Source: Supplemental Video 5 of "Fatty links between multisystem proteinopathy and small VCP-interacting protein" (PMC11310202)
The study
The authors express fluorescently tagged SVIP, a small protein that binds the ATPase VCP, in cultured human HEK293T cells. They mutate sites in SVIP predicted to carry fatty acids and test what this does to where SVIP and VCP are found and to the cells.

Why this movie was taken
It belongs to a set of live recordings comparing cells given normal SVIP with cells given a mutant. Here HEK293T cells were transfected with wild-type VCP-GFP and G2A-SVIP-mCherry, in which glycine 2, the predicted attachment site for the fatty acid myristate, is replaced by alanine. Only the red channel is shown, as a single panel: red reports G2A-SVIP-mCherry. VCP-GFP is present but not displayed; its channel and the merge are separate movies. There is no membrane, lysosome or nuclear marker in this channel. Confocal imaging, about 18 h after transfection. The file has 10 frames; the interval between them is not stated and no clock is printed. Scale bar 10 µm.

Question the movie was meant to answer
Where in living cells is this mutant SVIP found when VCP is co-expressed, and does its distribution change during the recording?

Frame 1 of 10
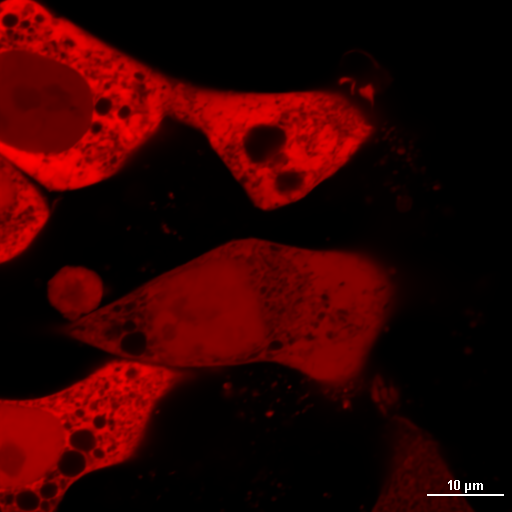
SVIP is a small adaptor that binds the ATPase VCP, which extracts and unfolds ubiquitinated proteins. In other work, SVIP inhibits ER-associated degradation and helps recruit VCP to lysosomes. Normally, myristate on glycine 2, probably with nearby palmitates, anchors SVIP to membranes. G2A should remove the myristate, so the movie probes where SVIP goes without that anchor while extra VCP is present.

The mutant now behaves largely as a soluble protein. G2A-SVIP-mCherry fills the cytoplasm, with no enriched rim at the plasma membrane or around the vacuoles. Its mottled texture probably reflects exclusion from mitochondria and other organelles. The round dark vacuoles also exclude it; they could be swollen ER, endolysosomes or lipid droplets, which this channel cannot separate.

The protein also enters nuclei but is sparser in patches that are probably nucleoli. At roughly 35 kDa the fusion could diffuse through nuclear pores. The nuclear share differs between cells: the upper-left nucleus is much dimmer than its cytoplasm, whereas in the weaker-expressing central cell it matches or slightly exceeds it. Binding to large VCP hexamers might retain SVIP in some cytoplasms, but VCP is not shown. Faint puncta between the bright cells may be lysosomes of low-expressing neighbours or cell fragments.

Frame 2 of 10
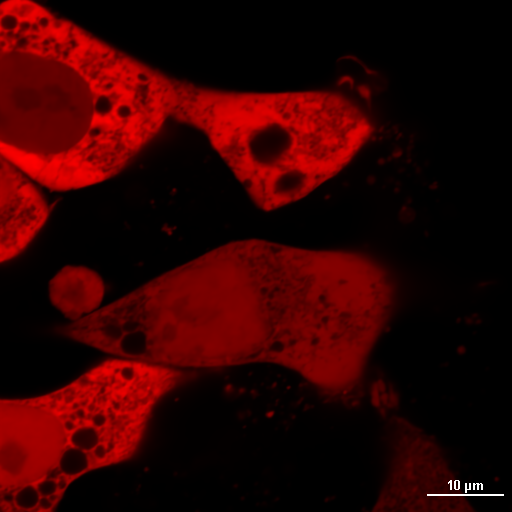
The mutant SVIP keeps its soluble-like distribution while the organelles around it move. Cytoplasm stays filled with G2A-SVIP-mCherry, no bright rim forms at the plasma membrane or the vacuoles, and each nucleus keeps its own level: still dim in the upper-left cell, still close to the cytoplasm in the central one. Any exchange through nuclear pores is therefore near balance, or slow compared with this unknown interval.

In the triangular cell, the larger vacuole shifts and changes outline, and fine dark gaps now break up cytoplasm that was more uniformly bright on its far side. Mitochondria, ER and vesicles have probably moved into that plane, pushing the soluble protein aside; a small focus change could contribute. Its cell outline barely changes.

The faint puncta outside the bright cells also change position relative to one another, and the curved membrane-like folds at this cell's tip reshape. That favours vesicles and thin protrusions of living, dim neighbours over fixed debris, although loose fragments could also drift.

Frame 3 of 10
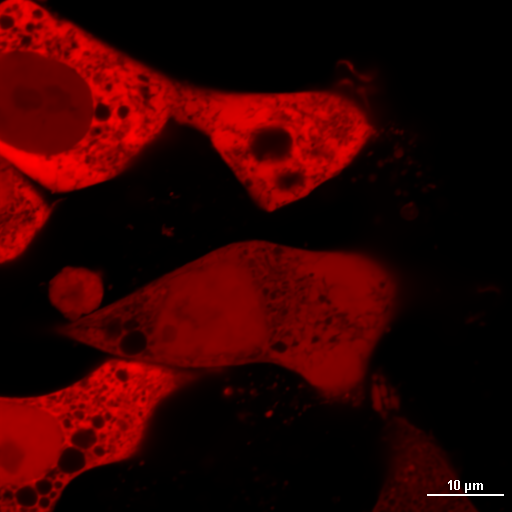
The mutant SVIP still behaves as a freely mixing cytosolic protein, while organelles rearrange within it. In the triangular cell body, the smaller vacuole loses its sharp edge and partly fills with haze, more likely because it moved out of the optical plane than because it shrank. Neither vacuole gains a G2A-SVIP rim. Fine dark gaps, probably mitochondria or ER, change pattern throughout the cytoplasm, including the neck toward the upper-left cell. That neck shows no clear boundary and the triangular part shows no obvious nucleus, so my earlier "triangular cell" may be a lobe of its neighbour.

In the central cell, the dark gaps beside the nucleus shift, but the smooth outer lobes remain largely free of them, suggesting uneven organelle distribution. In the lower-left cell, adjoining vacuoles move slightly without visibly fusing. Nuclear levels hold, so the protein's overall partitioning appears stable so far.

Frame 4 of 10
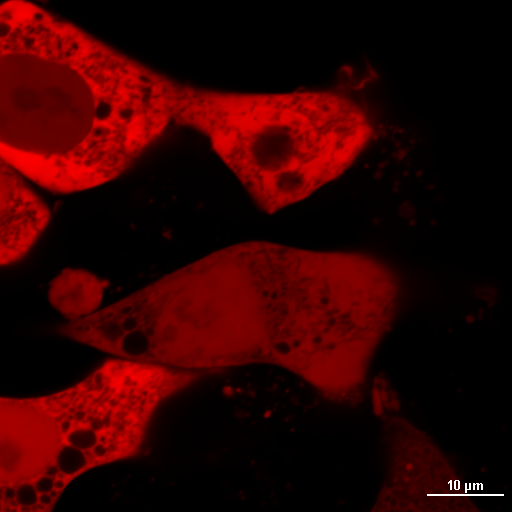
Organelles keep moving through a cytoplasm that the mutant SVIP fills almost evenly. In the triangular lobe, both vacuoles become hazier inside, although the smaller one keeps an oval outline. Vacuoles in the lower-left cell stay dark, so the change is local: the lobe or its organelles have probably shifted relative to the optical plane. The haze is probably out-of-focus cytoplasm, not SVIP entering the vacuoles, and neither gains a rim. More fine, partly elongated dark gaps cross the lobe, consistent with mitochondria or ER shifting into this plane.

In the lower-left cell, one large vacuole looks flatter and wider beside its neighbour; crowding, a plane shift or merging with a small vacuole could each explain that. The thin folds at the triangular tip bend into a new shape, and a small bump appears on the upper edge nearby, suggesting an active cell surface. A bright bump also appears at the edge of the small round body, which could be a bleb or a vesicle lying against it.

Each nucleus keeps its level relative to its cytoplasm, and no new G2A-SVIP clusters form in the bright cells.

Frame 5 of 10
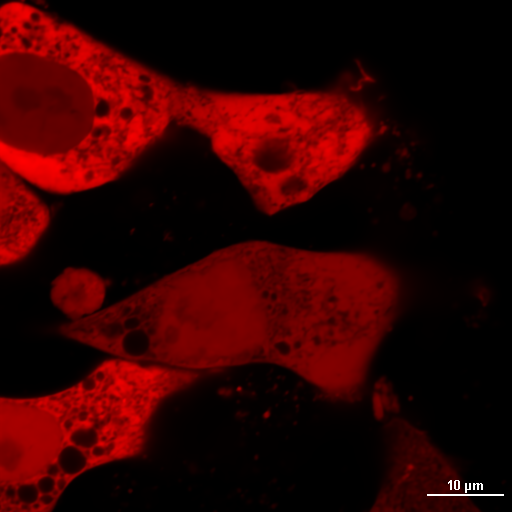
Vesicles and other organelles keep moving through the SVIP-filled cytoplasm, and the mutant protein simply flows around them. In the triangular lobe, the larger vacuole sits slightly lower with a blurred upper edge, and a small, partly dark body appears above it. More dark bodies also show in the upper-left cell and in the upper cytoplasm of the lower-left cell. They probably moved into the optical plane, since forming so many new vacuoles at once seems less likely. None has a G2A-SVIP rim, so even newly visible organelles show no sign of recruiting the mutant.

In the central cell, a few small gaps again dot the upper outer lobe, as isolated ones did in earlier frames. That region is therefore poor in organelles rather than closed to them. The lower-left cell's flattened vacuole stays separate from its large neighbour, which argues against those two fusing.

At the triangular tip, the curled fold fades while the branched one persists, and the bump on the lobe's upper edge swells into a faint dome. These are consistent with mobile surface protrusions. The bump beside the small round body dims. Nuclear levels still hold.

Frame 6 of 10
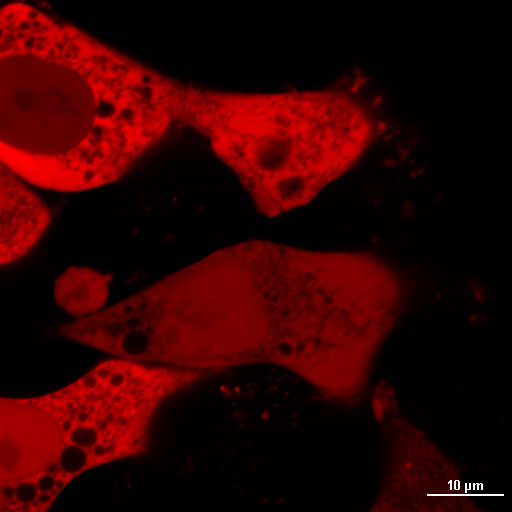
The mutant SVIP remains dispersed while vesicles move in and out of view around it. In the lower-left cell, round vacuoles become sharper in the upper cytoplasm, and the two large ones near the nucleus still touch without merging. In the triangular lobe, the larger vacuole is now hazy and the small body above it fades, supporting movement through the optical plane over a lasting new vacuole. None of these bodies gains a G2A-SVIP rim.

In the central cell, several rounded gaps give way to a finer mesh, and the upper outer lobe is almost smooth. Organelles therefore seem to visit that region only briefly.

Cell surfaces also stay active: the branched fold at the triangular tip becomes shorter and thicker. The small round body's bump brightens again after dimming, at nearly the same place. That favours one bleb or adhering vesicle bobbing through focus over a bump newly formed now.

Puncta below the central cell brighten and rearrange, probably vesicles moving through focus in a dim neighbour. Nuclear levels hold.

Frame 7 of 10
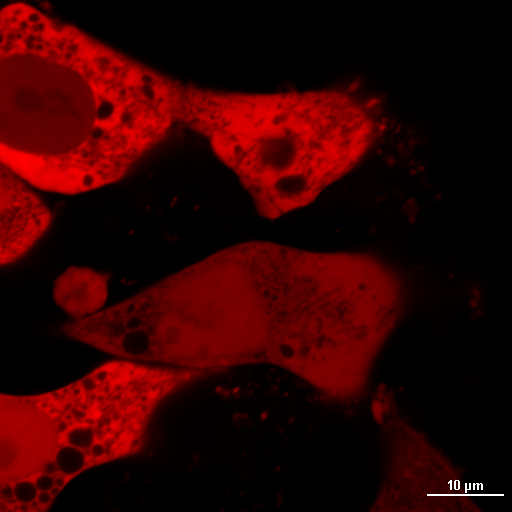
Long, thin organelles now line up in the triangular lobe, and the mutant SVIP is excluded from them as it is from the vacuoles. Dark threads run toward the lower tip and beside the larger vacuole; they are probably mitochondria or ER tubules extended along the cytoskeleton, although the one reaching the cell edge could be a membrane fold. The smaller vacuole becomes a sharp, dark oval, consistent with moving back into focus, and still carries no G2A-SVIP rim. An elongated body is distinct again above the larger vacuole, so it may be one lasting vesicle that bobs through the plane rather than a passing one.

In the central cell, a small round organelle appears in the smooth outer lobe, another visit to that organelle-poor region. In the lower-left cell, the upper vacuoles blur while the two large ones shift together, still separate.

The branched surface fold is reduced to a short stub. Nuclear levels hold, and no new SVIP clusters form in the bright cells.

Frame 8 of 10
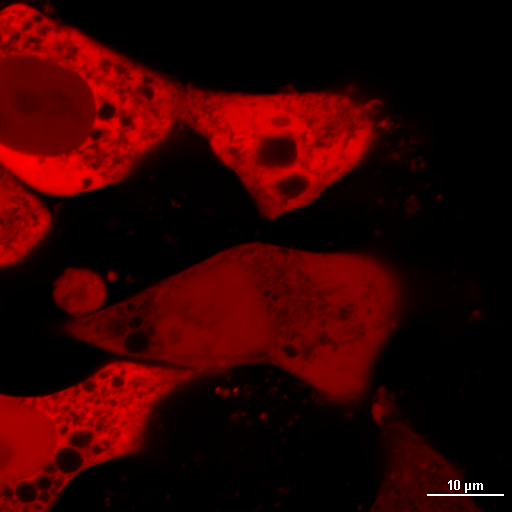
The bump beside the small round body now stands clear of it as a separate round bud, with G2A-SVIP-mCherry at similar brightness. It looks like shed cytoplasm, but in the companion VCP-GFP recording of these cells the bud carries about seven times more VCP signal than the body. Simple pinching-off of the body's contents therefore fits poorly. The bud is more likely a vesicle or fragment from a VCP-expressing cell, or the tip of a thin protrusion rising into this plane; a tether could lie out of focus. The round body, rich in SVIP but poor in VCP, may be a cell expressing little VCP or a cell fragment, and no death marker is shown.

In the triangular lobe, the larger vacuole sharpens and darkens while the smaller one stays dark, again suggesting movement through focus. The dark threads toward the lower tip disappear, so they were mobile or only briefly in plane. In the lower-left cell, the upper vacuoles sharpen again and the two large ones remain separate.

No vacuole gains a SVIP rim, and nuclear levels hold.

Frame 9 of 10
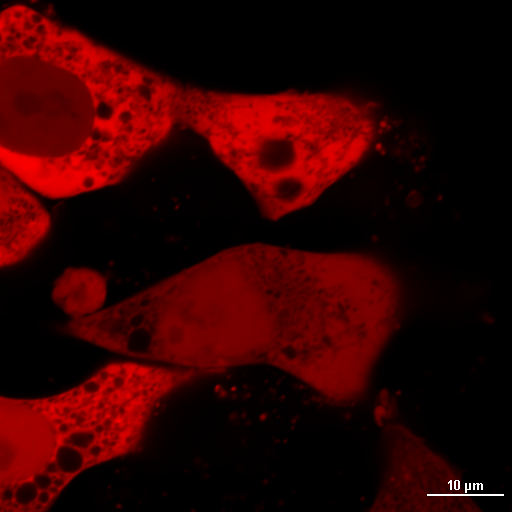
The bright bud beside the small round body leaves view. Only a faint haze marks its former place, with a small dim spot slightly farther out. The companion VCP-GFP recording shows weak VCP at the haze but little at the outer spot, so the bud probably sank out of the optical plane and the spot is probably another particle. Bursting cannot be excluded. The round body keeps its size and brightness, but a cleft deepens on its opposite side and sets off a lobe, so its surface is being remodelled.

Inside the bright cells, organelles keep shifting through SVIP-filled cytosol. More rounded gaps are distinct in the upper-left and lower-left cells, probably vesicles moving into focus, though some could be swelling. The elongated body above the triangular lobe's larger vacuole stays in place but becomes irregular, favouring one lasting organelle, or a cluster, over repeated new arrivals. In the lower-left cell, the two large vacuoles still touch without merging.

The lobe's upper bump flattens, and puncta beside its tip brighten and rearrange. No vacuole gains a SVIP rim, and nuclear levels hold, so the mutant's partitioning remains stable.

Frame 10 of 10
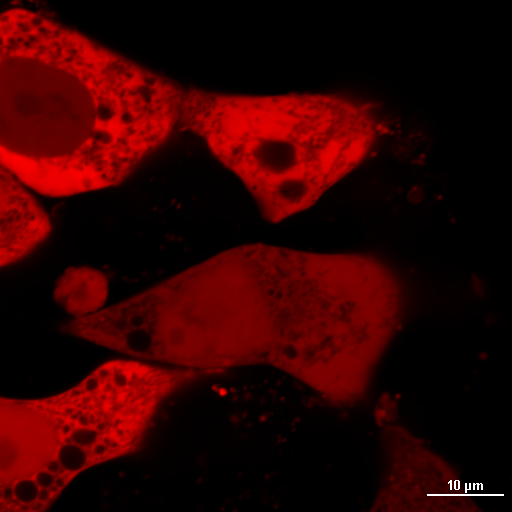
The mutant SVIP ends as it began, dispersed through cytosol and nuclei while organelles move within it. The triangular lobe's larger vacuole becomes wider and more angular, probably because neighbouring organelles or the cytoskeleton deform it or a different level is now in focus. The elongated body above it is gone, so my inference of a lasting organelle there is weaker. Fine dark threads reappear toward the lower tip, consistent with mobile mitochondria or ER.

At the neck, a dim band that had been deepening over the last few frames becomes a clear curved edge beside the upper-left cell. Over the movie the lobe has crept roughly 1 µm away from that cell's nucleus, so the neck may be thinning or two overlapping cells may be parting. A fold in one cell could look similar.

In the lower-left cell, several vacuoles sharpen and the two large ones remain separate. One punctum below the central cell brightens, probably a vesicle coming into focus or merging with another.

Across the movie, G2A-SVIP shows no lasting recruitment to vacuole rims or the cell edge, and nuclear levels hold. That fits loss of membrane anchoring, but this channel cannot show whether SVIP still binds VCP.

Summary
SVIP is an adaptor for the ATPase VCP, normally held on membranes by fatty acids. Without the glycine that should carry myristate, G2A-SVIP-mCherry behaves largely as a soluble protein. From frame 1 to 10 it fills the cytoplasm, enters nuclei to a different degree in each cell, and is excluded from vacuoles and from fine gaps that are probably mitochondria, ER and vesicles.

The organelles move while the protein's distribution holds. In the triangular lobe, both vacuoles haze over in frames 4 and 5; the smaller is dark again by frame 7 and the larger by frame 8, probably by moving through focus. In the lower-left cell, two large vacuoles stay in contact without merging. Thin folds at the lobe's tip, arching about 5 µm out in frame 1, curl, branch and shrink back by frame 8. The neck beside the upper-left cell dims and shows a clear edge by frame 10, as the lobe creeps roughly 1 µm away. A bump beside the small round body is bright in frames 4 and 6, stands apart as a bud in frame 8 and is nearly gone by frame 9. The frame interval is unknown, so these changes have order but no rates.

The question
The movie answers this well for location. In the bright cells, G2A-SVIP is diffuse in cytoplasm and nucleus, with no lasting enrichment at vacuole rims or the cell edge, and this does not visibly change (compare frames 1, 6 and 10). Faint puncta outside these cells move and brighten, most clearly below the central cell in frame 10, but their identity is not shown here.

This movie contains no wild-type SVIP, but the companion wild-type recording shows bright rings around vesicles and signal along the cell edge, so the diffuse pattern fits lost membrane anchoring. In other work, G2A likewise abolished SVIP's relocalization of VCP (PMC3164199). A small membrane-bound pool could hide under the bright cytosol. The companion VCP channel of these cells also shows diffuse cytoplasm without vacuole rims, with VCP largely excluded from nuclei. Overlap of two diffuse signals does not prove binding.

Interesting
1. The nuclear share differs between cells. Relative to clear cytosol, nuclear SVIP is about 0.4 in the upper-left cell, 0.8 in the lower-left one and 0.9 in the central one, stable throughout. The two bright cells have similar cytosolic SVIP, but in the companion channel the upper-left cell has about 1.6 times more VCP. Cytoplasmic retention by VCP fits, but four readable nuclei cannot establish it. Test: measure many cells, add a VCP-binding mutant of SVIP, and photobleach nuclei.

2. Large vacuoles occur in bright cells and in the dimmer central cell. In other work, SVIP overexpression caused vacuolation (PMC3164199); if these arise the same way, myristate may not be required. Confidence is low without controls. Test: count vacuoles in untransfected, VCP-only and wild-type SVIP cells, with ER, lysosome and lipid markers.

3. Puncta lie where cytosolic signal is faint, and the companion channel shows little VCP-GFP in them. In another G2A recording with LysoTracker, many such puncta overlap the lysosome dye. mCherry resists acid and lysosomal proteases (PMC10085801), so it may persist in lysosomes after SVIP is degraded or after uptake of debris. Confidence is moderate for lysosomes, low for the route. Test: a membrane dye and a lysosomal protease inhibitor.

4. The bud in frame 8 matches the round body in SVIP but carries about seven times its VCP signal in the companion channel. It is therefore probably not simply shed from that body. Test: image in three dimensions with a membrane dye.

